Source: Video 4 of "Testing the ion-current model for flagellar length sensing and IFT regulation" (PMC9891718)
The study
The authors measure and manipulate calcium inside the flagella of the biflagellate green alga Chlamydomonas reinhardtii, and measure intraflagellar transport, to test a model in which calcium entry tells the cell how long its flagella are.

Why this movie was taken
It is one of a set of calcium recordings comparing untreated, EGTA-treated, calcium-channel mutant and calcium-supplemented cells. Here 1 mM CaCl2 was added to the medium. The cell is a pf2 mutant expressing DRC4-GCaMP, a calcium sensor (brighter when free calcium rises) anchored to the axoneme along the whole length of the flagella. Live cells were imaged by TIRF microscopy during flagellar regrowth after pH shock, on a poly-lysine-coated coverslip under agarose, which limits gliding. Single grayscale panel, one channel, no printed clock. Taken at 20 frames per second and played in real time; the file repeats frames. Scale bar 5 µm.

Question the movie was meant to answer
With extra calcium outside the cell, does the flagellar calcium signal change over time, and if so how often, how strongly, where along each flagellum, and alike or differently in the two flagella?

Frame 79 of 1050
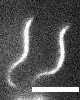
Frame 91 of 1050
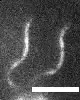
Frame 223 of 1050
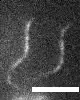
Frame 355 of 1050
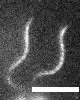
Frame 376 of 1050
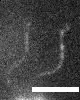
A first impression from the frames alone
Synchrony comes in an episode, while whole-movie overlap is barely above chance. Seen: between about 7 and 20 s the flagella rise together repeatedly, often within 0.3 s, but later mostly fire apart. Inference: from the summary's figures (both high about 43%, neither about 18%, one only about 39%) and similar occupancy in the two, independent flagella would both be high about 39% of the time and both low about 14%. So the whole-movie coupling is weak. Either coupling is intermittent and was lost, or two similar rhythms drifted through the same phase. The earlier notes lean on a shared depolarization more than this overlap supports.

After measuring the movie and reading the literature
Two flagella's calcium pulses briefly align
In one calcium-supplemented algal cell, the calcium pulses of the two flagella lined up for about nine seconds more closely than independent pulsing usually gives, then ran largely out of step; whether they are truly coupled cannot be settled from one cell.

First, the limits. This is one cell and one episode. The test that would decide it, many calcium-supplemented cells with flagella paired across cells, cannot be run: the set holds no other calcium movie in this condition. Two checks also came out against a strong reading. Rises of the two flagella are not matched within 0.3 s beyond chance (4 of 6 in the episode, 15 of 25 overall), and one of four pairings of flagella from different cells was nearly as aligned (r 0.235, best window 0.59).

What is seen: each flagellum lets in calcium in pulses. With local background and shared fading removed, the two traces correlate at 0.56 in frames 140-400 and at 0.18 afterwards. Phase difference stays near zero in the episode and then slips. The first reader's refutation test was run: surrogate trains with the same spectrum or cycles, scored by their best window, match the alignment in 0.2-2% of runs, and 1 of 420 shifted cross-cell pairings reaches the long-window value. Chance drift is disfavoured, not excluded, and correction for multiple tests brings some values to about 0.05-0.08.

Whole-movie overlap is small but above chance (both high 27.6% against 21.9%; r = 0.27, p about 0.0005-0.0075), so 'barely above chance' is right in size only. That coupling was present and then lost is not shown: steady weak coupling gives similar swings (range p = 0.10, contrast p = 0.062).

Leakage of light was the most serious artefact, since a 10-15% leak would erase much of the whole-movie value. Measured leak is under 1%, and the cell body does not follow. The clock needs changing: the authors' kymograph lasts about 36 s, placing the episode near 4.7-13.3 s.

Mechanism is untested. Shared voltage, cytosolic calcium, mechanical pull, redox and light all remain guesses.

Control, ppr2 and dual-colour movies show no such alignment, 0 of 3, but none has added calcium and in two one flagellum is almost silent. The source paper says there is no correlation, citing its control cell, while its Fig. 3A displays this cell's pair without remark. Synchronous flagellar spikes are already known under oxidant treatment (PMC13505981), and osmotic spikes do not routinely coincide (PMC5111745). What is left as new is a possible spontaneous, transient case in one cell, worth a cheap recount of the authors' existing CaCl2 recordings.

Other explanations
1) Independent similar rhythms passing through the same phase, about 0.35. For: irregular phase with slips after frame 400, onset tests mostly null, one cross-cell pairing reached r 0.235/0.59. Against: 0.2-2% of surrogate runs reach the real value; 1-4 of 420 shifted cross-cell pairings.
2) Steady weak coupling that only looks episodic, about 0.3 (part of the 0.6 above). For: range, sd and contrast within constant-coupling surrogates (p 0.10, 0.29, 0.062). Against: window maximum p = 0.026.
3) Leakage, focus or lamp, about 0.05. For: mid background follows both; a 10-15% leak would explain much of the whole-movie value. Against: net leak under 1%, cell body unrelated.
4) Shared fading and slowing. Raw 0.64 is inflated by it; after normalisation, local cycle shuffling still gives p 0.007-0.017.

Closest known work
PMC13505981 (2026; passages opened), nearest: oxidant t-BOOH gives highly synchronised calcium spikes in cis and trans flagella of wild type; TEMPOL disrupts cis-trans coupling. Same: paired flagellar spike synchrony that can be gained and lost. Differs: drug treatment; no spontaneous within-recording episode or surrogate test in the passages read. Left as new: only a possible undrugged, transient case in added calcium.
PMC5111745 (2016; passages opened): osmotic spikes in the two flagella do not routinely coincide; it cites Wheeler 2008 (not opened) for simultaneous rises in both flagella when external calcium is added.
PMC3555763 (opened): flagella can act independently.
PMC8318260 (review; passages opened): compartmentalised flagellar calcium.
PMC9891718 (source; opened): no correlation. Collingridge 2013 and Fort 2021 seen only as citations.

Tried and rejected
Raw correlation 0.64: inflated by shared fading. Onset matching: no clear excess. Body brightness as driver: no relation, though the patch may be autofluorescence. Leak: hypothetical 5, 10, 15% subtraction lowers whole-movie r to 0.19, 0.10, 0.005 and gives window p 0.01, 0.03, 0.12; measured leak is under 1%, so these are upper scenarios. Tests of frames 1-400 alone use a boundary chosen after seeing the data and are not relied on. Positive control: a planted 130-sample shared block was found in 200 of 200 surrogates. Control kymograph pairs judged by eye only.

